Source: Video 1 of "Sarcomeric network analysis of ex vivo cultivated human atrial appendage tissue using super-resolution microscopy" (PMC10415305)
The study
The authors cut thin living slices (250 µm, vibratome) from left atrial appendages removed during heart surgery from male patients with atrial fibrillation. They keep the slices on semi-porous inserts at an air-liquid interface for up to 10 days, without electrical stimulation or mechanical preload, and follow metabolic activity, sarcomere organisation and gene expression over time.

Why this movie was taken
It is a supplementary recording of the basal state of the living tissue, to go with the measurements on fixed or processed slices. It shows one freshly prepared slice at day 0, immediately after the start of cultivation, with no electrical stimulation. Single-panel bright-field view in greyscale; no stain or fluorescent marker is described for this recording. Black arrows were added by the authors to mark regions of interest in the tissue. Scale bar 100 µm. No clock is printed and the frame interval is not stated.

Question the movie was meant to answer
What, if anything, does the unstimulated tissue do at the start of culture, and is it the same across the field and at the arrows?

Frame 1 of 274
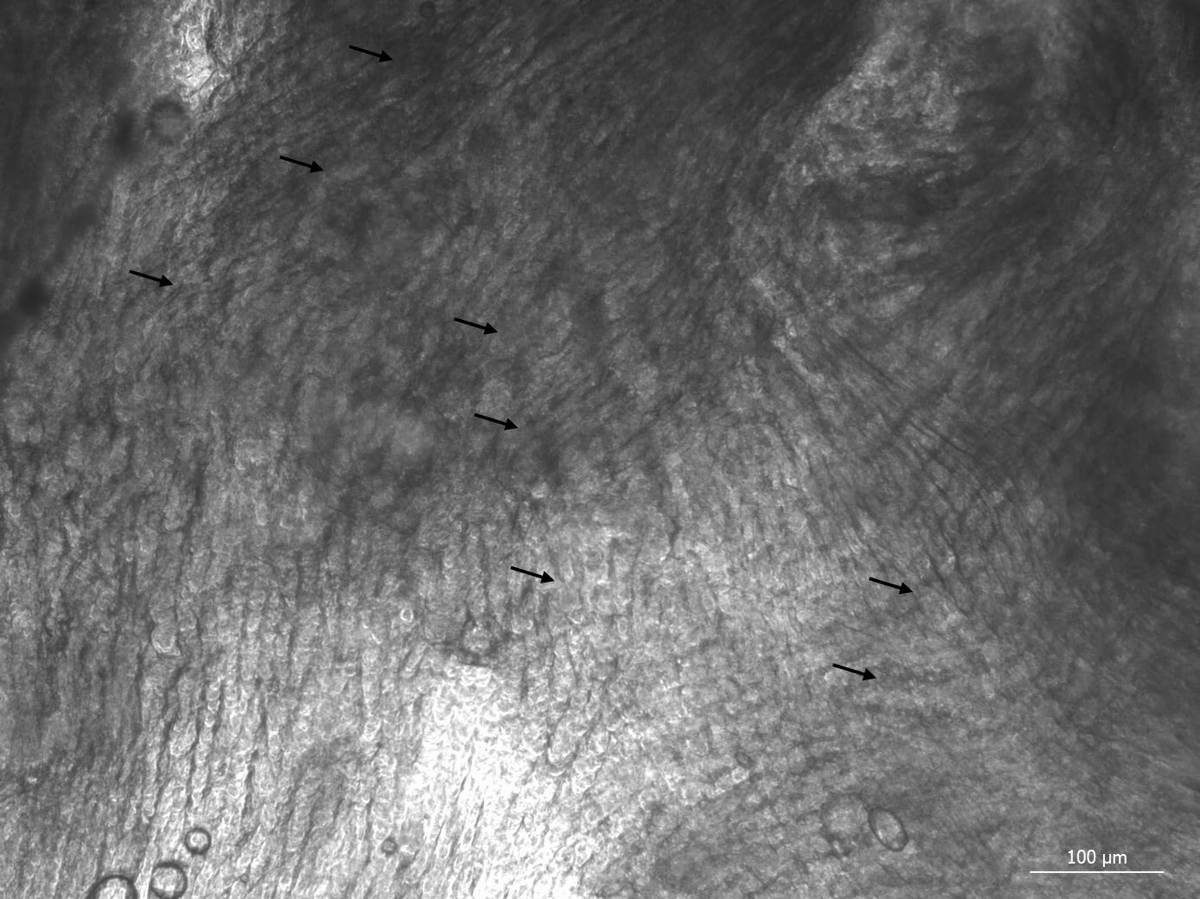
This is working atrial muscle from a fibrillating human heart, still alive as a thin slice but cut off from its pacemaker, nerves, blood flow and normal stretch. Its cardiomyocytes lie in branching strands within collagen, alongside fibroblasts and vessels. Normally, an action potential passes between myocytes through gap junctions; calcium entering through L-type channels triggers more release from the sarcoplasmic reticulum through ryanodine receptors, and sarcomeres shorten until the calcium is pumped away.

Atrial working myocytes usually wait for an incoming impulse, so without pacing a healthy sheet could stay quiet. In other studies, however, myocytes from fibrillating atria often leak calcium from their stores, and cutting can overload damaged cells. The movie therefore tests whether the slice moves by itself, and whether cells act together, as a coupled tissue would, or separately.

The muscle still keeps its layered architecture: strands run roughly parallel in one region, sweep obliquely in another and fan around a curved boundary, as expected where atrial bundles cross. Darker areas are probably thicker or denser tissue. The eight arrows span several of these fibre directions, with no obvious structural difference at their tips. Intact texture does not prove viability, and one unlabelled frame cannot distinguish resting from contracting cells.

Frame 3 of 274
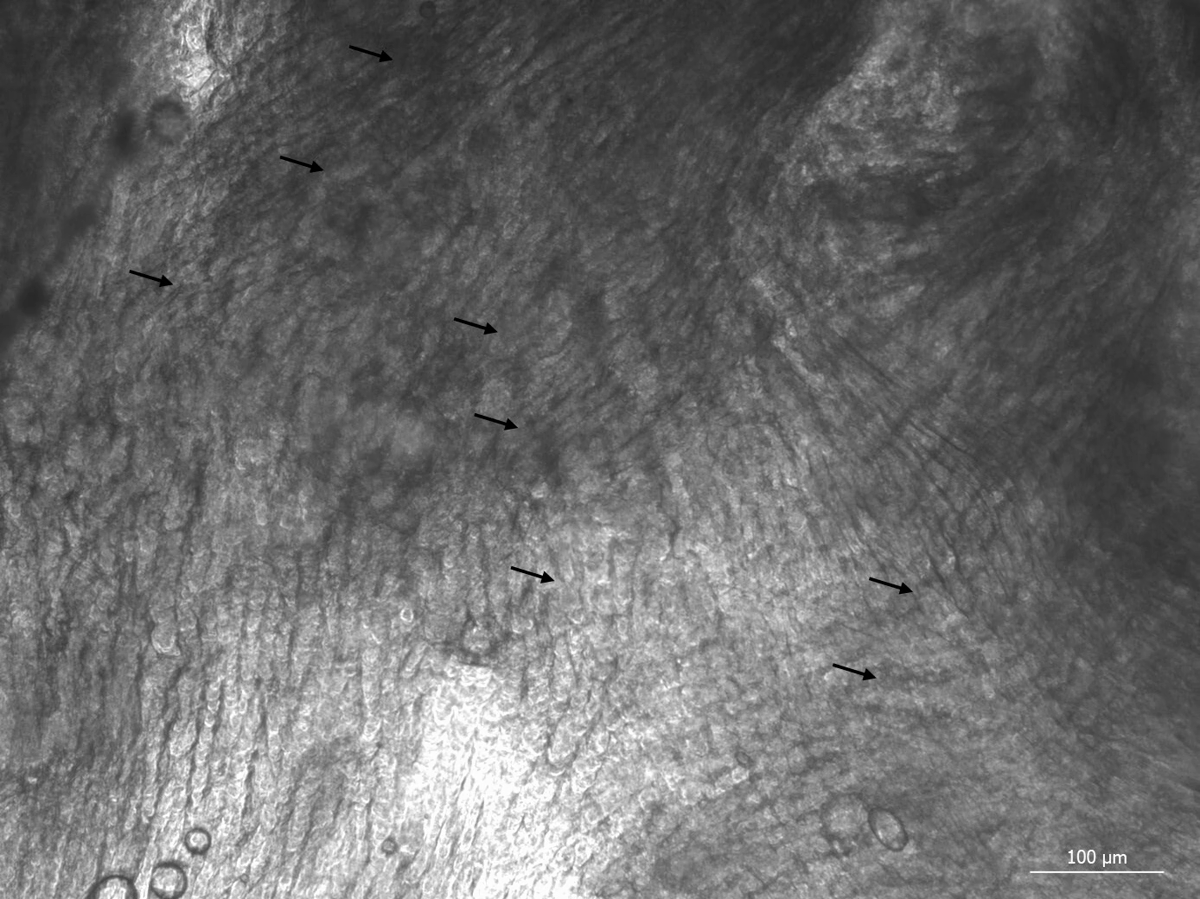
Some of the myocytes are already contracting or relaxing without any pacing. From frame 1 to frame 3 the patch of cells in the fanning region, beside the last two arrows, slides about 0.2 µm away from the curved boundary, and the narrow upper end of the bundle beside the central arrows shifts by about as much. The parallel strands away from the arrows stay within a few hundredths of a micrometre, so this is local shortening or relaxation and not movement of the slice.

Active cross-bridges are the likely cause, which would need cytosolic calcium to be changing in these cells. Neither calcium nor voltage is reported here, so the trigger is a guess: spontaneous release from the sarcoplasmic reticulum, or a local action potential. A beat carried by gap junctions through the whole sheet should have drawn all the bundles along together, and most of the field does not move. Two frames cannot show whether the cells are shortening or returning to rest, nor whether the movement repeats.

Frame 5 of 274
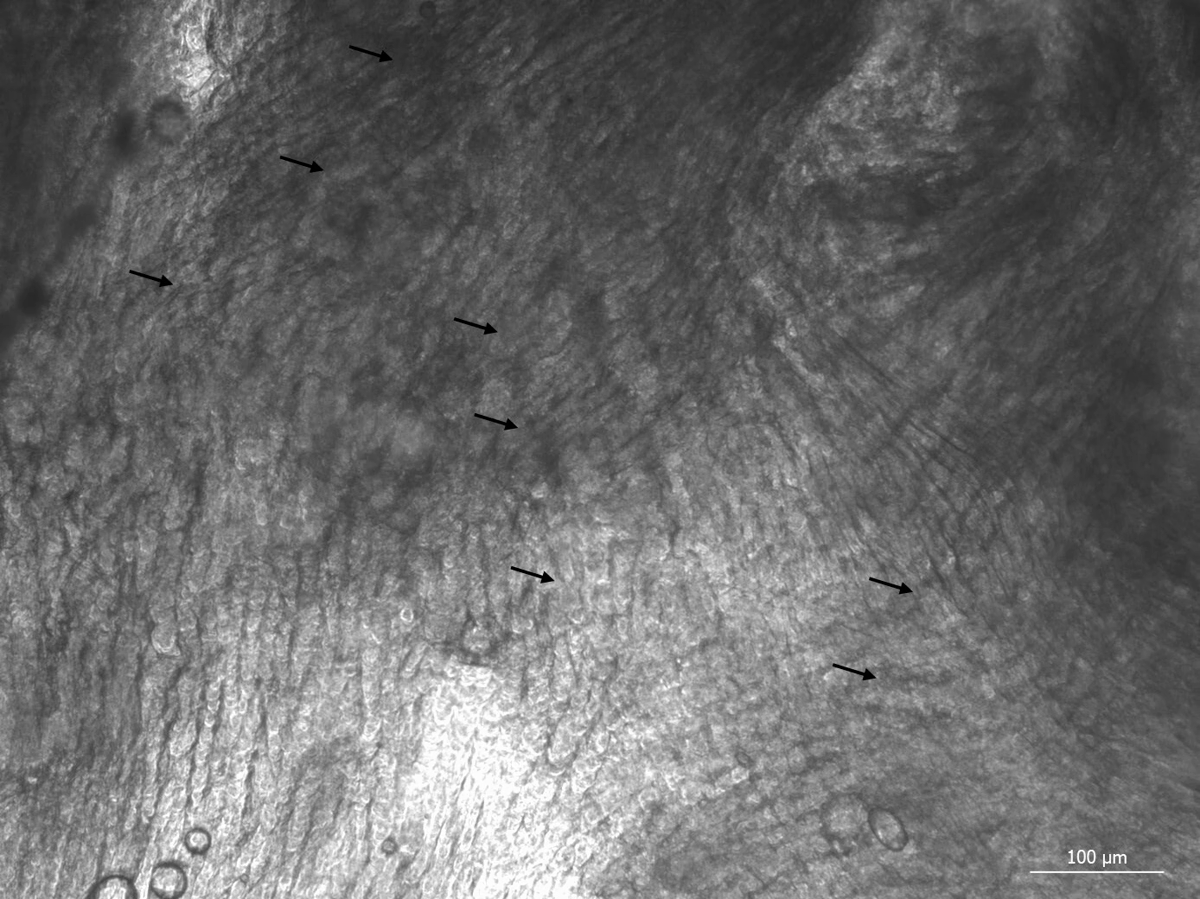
The cells in the fanning patch now move fastest: from frame 3 to frame 5 the tissue just beyond the lower of its two arrows travels a further 0.55 µm or so away from the curved boundary, and the cells at the other arrow about 0.2 µm the same way. The two arrowed sites therefore behave as one mechanical unit, either because their myocytes fire together or because one group pulls the other along.

The body of the central bundle shifts by only about 0.1 µm, in the opposite sense, and unarrowed strands stay almost still. Neighbouring bundles are thus at different points in their own cycles within two frames, which argues against a single impulse sweeping the field. The junction between bundles probably takes up the strain: collagen clefts that give slightly would let one group shorten without dragging the next. A displacement of half a micrometre is small beside the several micrometres an unloaded myocyte can shorten, as expected if the active cells are tethered to quiet neighbours.

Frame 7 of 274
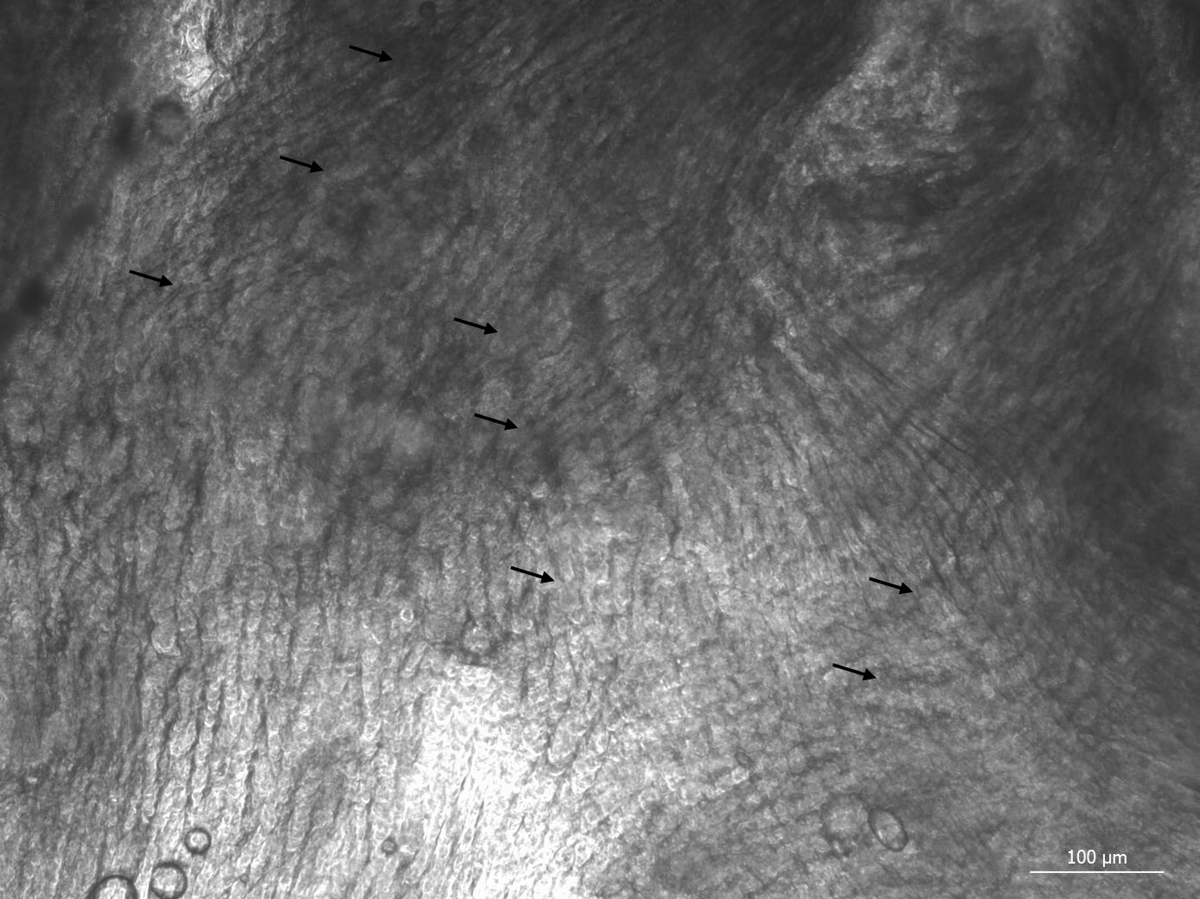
The fanning patch reaches its turning point at about frame 6, some 0.8 µm from where it stood in frame 1, and starts back by frame 7. A reversal within a frame or two is what a twitch does: cross-bridges detach or re-engage as calcium falls or rises, and the stretched surroundings recoil. Slow drift or contracture would not reverse.

The central bundle does something different at the same time, moving about 0.35 µm toward the curved boundary's side between frames 5 and 7. A third site is also active: the narrow oblique strand beside the first three arrows shifts by 0.1 to 0.2 µm, with its two ends moving in opposite directions, as if cells in the strand are shortening or lengthening against each other. Strands elsewhere hold still. All three groups of arrows therefore lie beside moving muscle, and the cells between the groups do not follow, so activity is confined to separate strands.

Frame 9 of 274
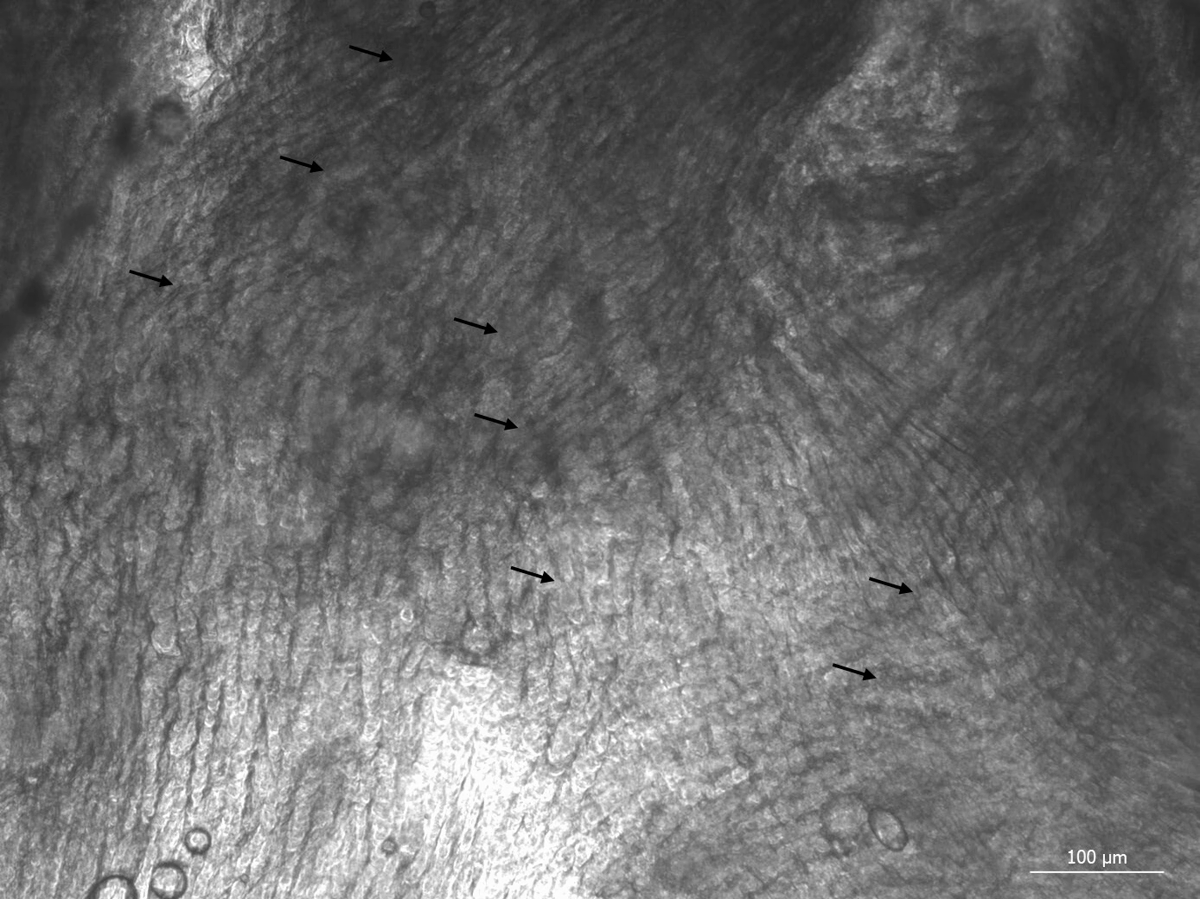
The muscle completes its first visible cycles. The fanning patch returns by about 0.35 µm between frames 7 and 9, and the central bundle, having moved the other way, comes back by about 0.27 µm. The oblique strand beside the first three arrows is still under way, each end continuing by about 0.1 µm in its own direction. Out-and-back movement within a few frames fits calcium being released and then pumped back into the stores, so these myocytes must be alive enough to cycle calcium and spend ATP, although calcium itself is not seen.

The return of the fanning patch is incomplete so far, which could mean a slow shift of its resting position or simply the next twitch starting early. In other studies, myocytes from fibrillating human atria show more frequent inward currents set off by spontaneous store release (PMC8616167), a plausible trigger for unpaced twitches. Arrowed regions and the rest of the field now clearly differ: cells near the arrows move and unmarked strands do not.

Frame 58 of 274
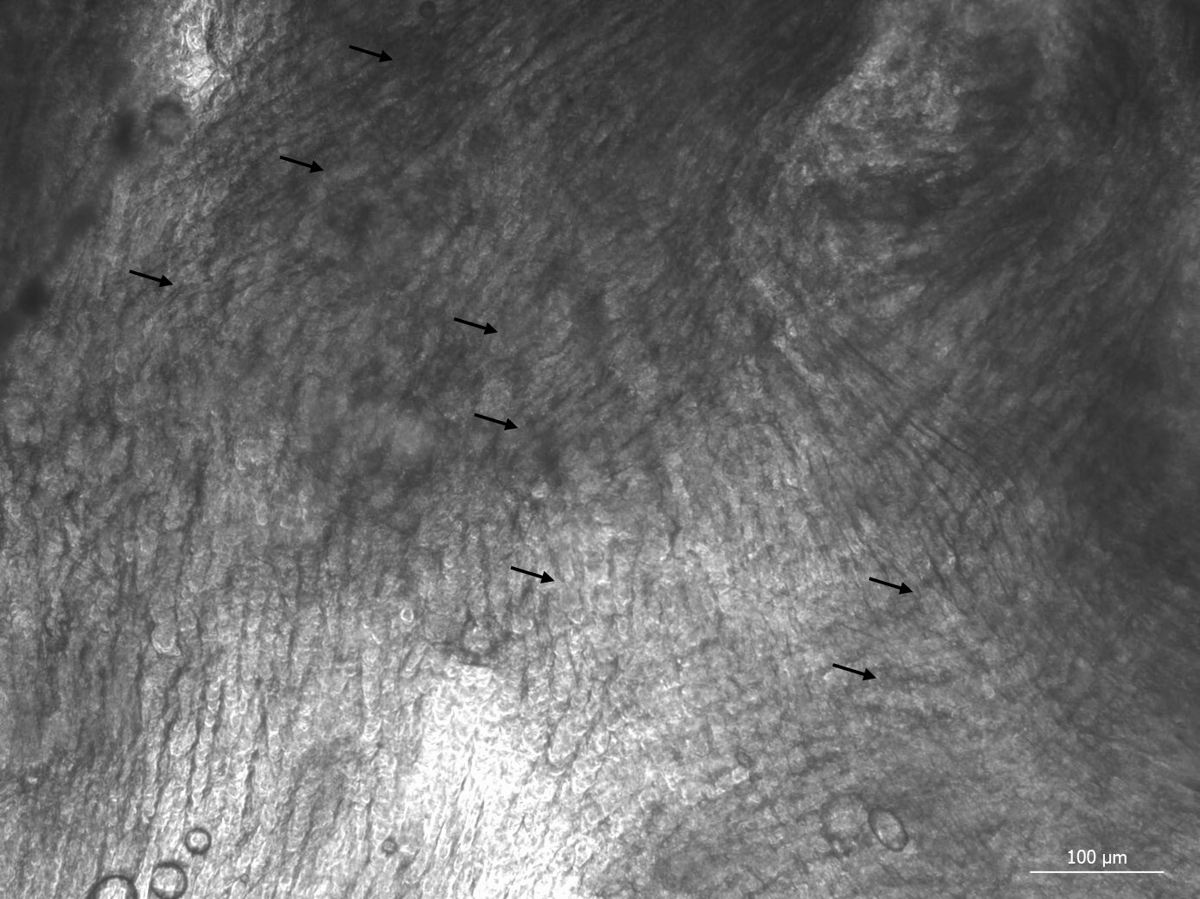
Three groups of myocytes twitch again and again, each to its own rhythm. Between frames 9 and 58 the fanning patch swings by about half a micrometre roughly every 8 frames, then nearly stops from about frame 40 to 48 before starting again. The central bundle cycles about seven times at uneven intervals. The oblique strand is slower, with one cycle about every 12 frames, its two ends keeping a similar pace.

One impulse travelling through coupled tissue would give all three the same interval with fixed delays, so these groups are probably driven separately. The dropped beats in the fanning patch also leave the other groups unaffected. Asynchronous, unpaced calcium release in neighbouring myocytes is known from rat cardiac muscle (PMC6062622), and the same process could drive these cells, though a small ectopic focus firing action potentials within each strand is not excluded.

The clefts and strands outside the active groups keep their places, so the contractions leave no lasting shortening across the tissue.

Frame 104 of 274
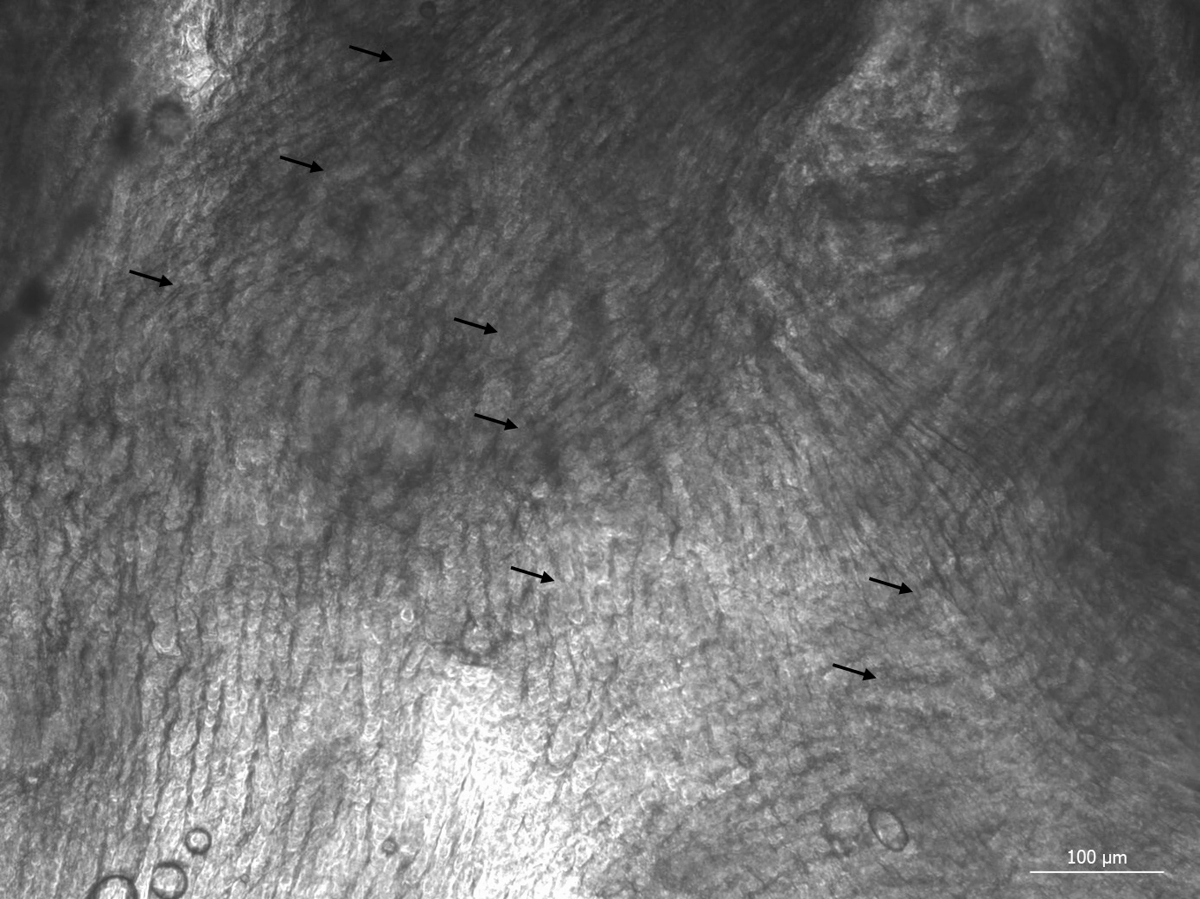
The fanning patch now contracts harder and very regularly, about every 8 frames through frames 58 to 104, with excursions of half to three quarters of a micrometre. Nearly even spacing suggests a refractory clock: after each release the sarcoplasmic reticulum must refill and its ryanodine receptors recover before the next release can start. That is a guess from timing alone.

The central bundle has a burst of stronger twitches around frames 80 to 92 but keeps irregular intervals. Its narrow upper end follows a steady rhythm of its own, roughly one cycle in 9 or 10 frames, while the broad lower part is faster, at about 7. Cells within one bundle are therefore only partly linked. The oblique strand continues at its slower 11 to 12 frames.

Stronger beats in the fanning patch do not recruit the other groups. Either too few cells fire together to drive a propagated impulse, or gap-junction coupling across these borders is weak; quiet neighbours draining the current would have the same effect. Unarrowed parallel strands remain still.

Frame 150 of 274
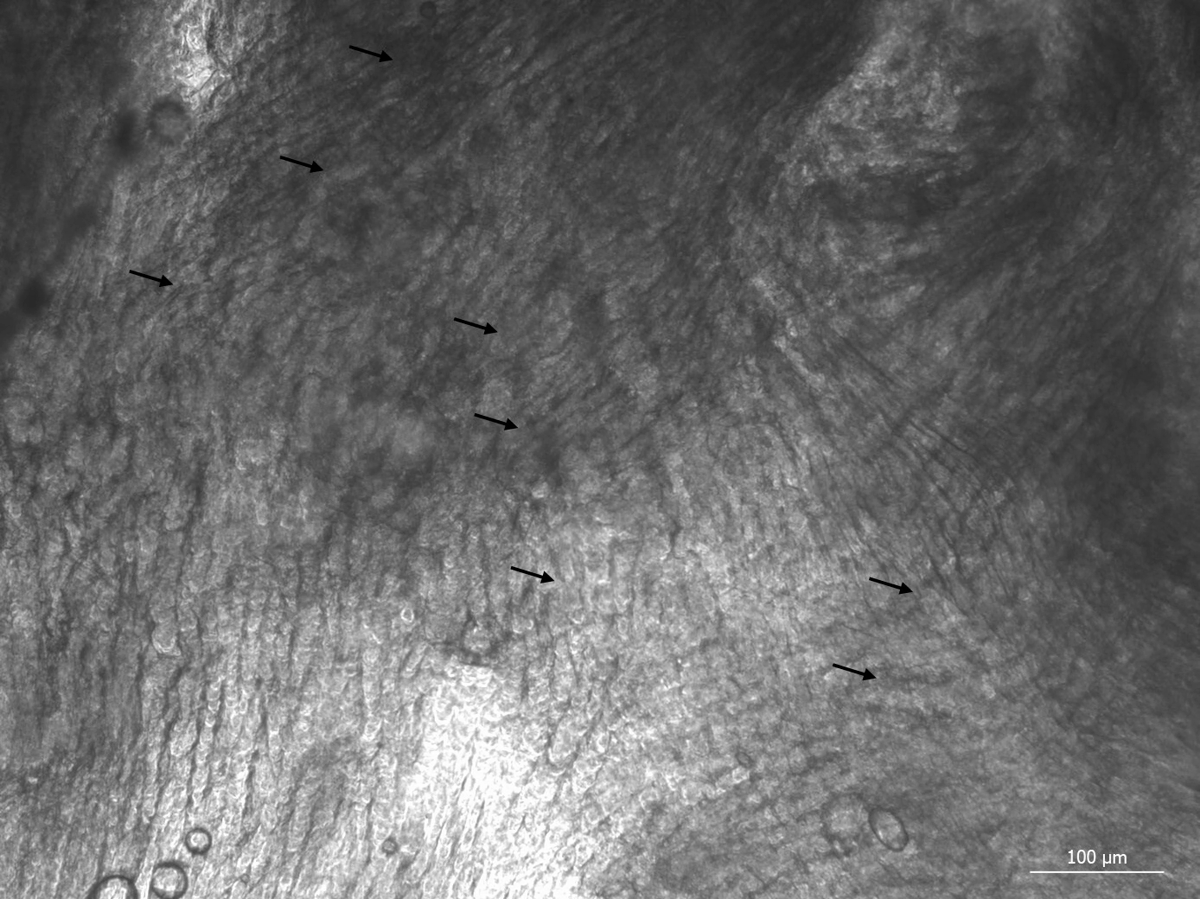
All three groups keep twitching. The fanning patch gives six more cycles, 7 to 9 frames apart, up to about frame 149. The central bundle gives about six at uneven intervals, and the oblique strand about four.

In the middle of the oblique strand the disturbance now visibly travels: a band of altered contrast runs toward the third arrow at about 5 to 6 µm per frame, crosses some 40 µm and stops. Contraction carried along a cell this way fits a calcium wave, in which release from one cluster of ryanodine receptors diffuses to the next and sets it off, with sarcomeres shortening as the front passes. A normal action potential should instead switch on a whole cell almost at once. The wave stops within a span shorter than a typical myocyte, so it probably stays inside one cell, but cell borders are not marked and a mechanical tug passing along the strand is possible. A calcium indicator would decide.

The strands away from the arrows still hold still.

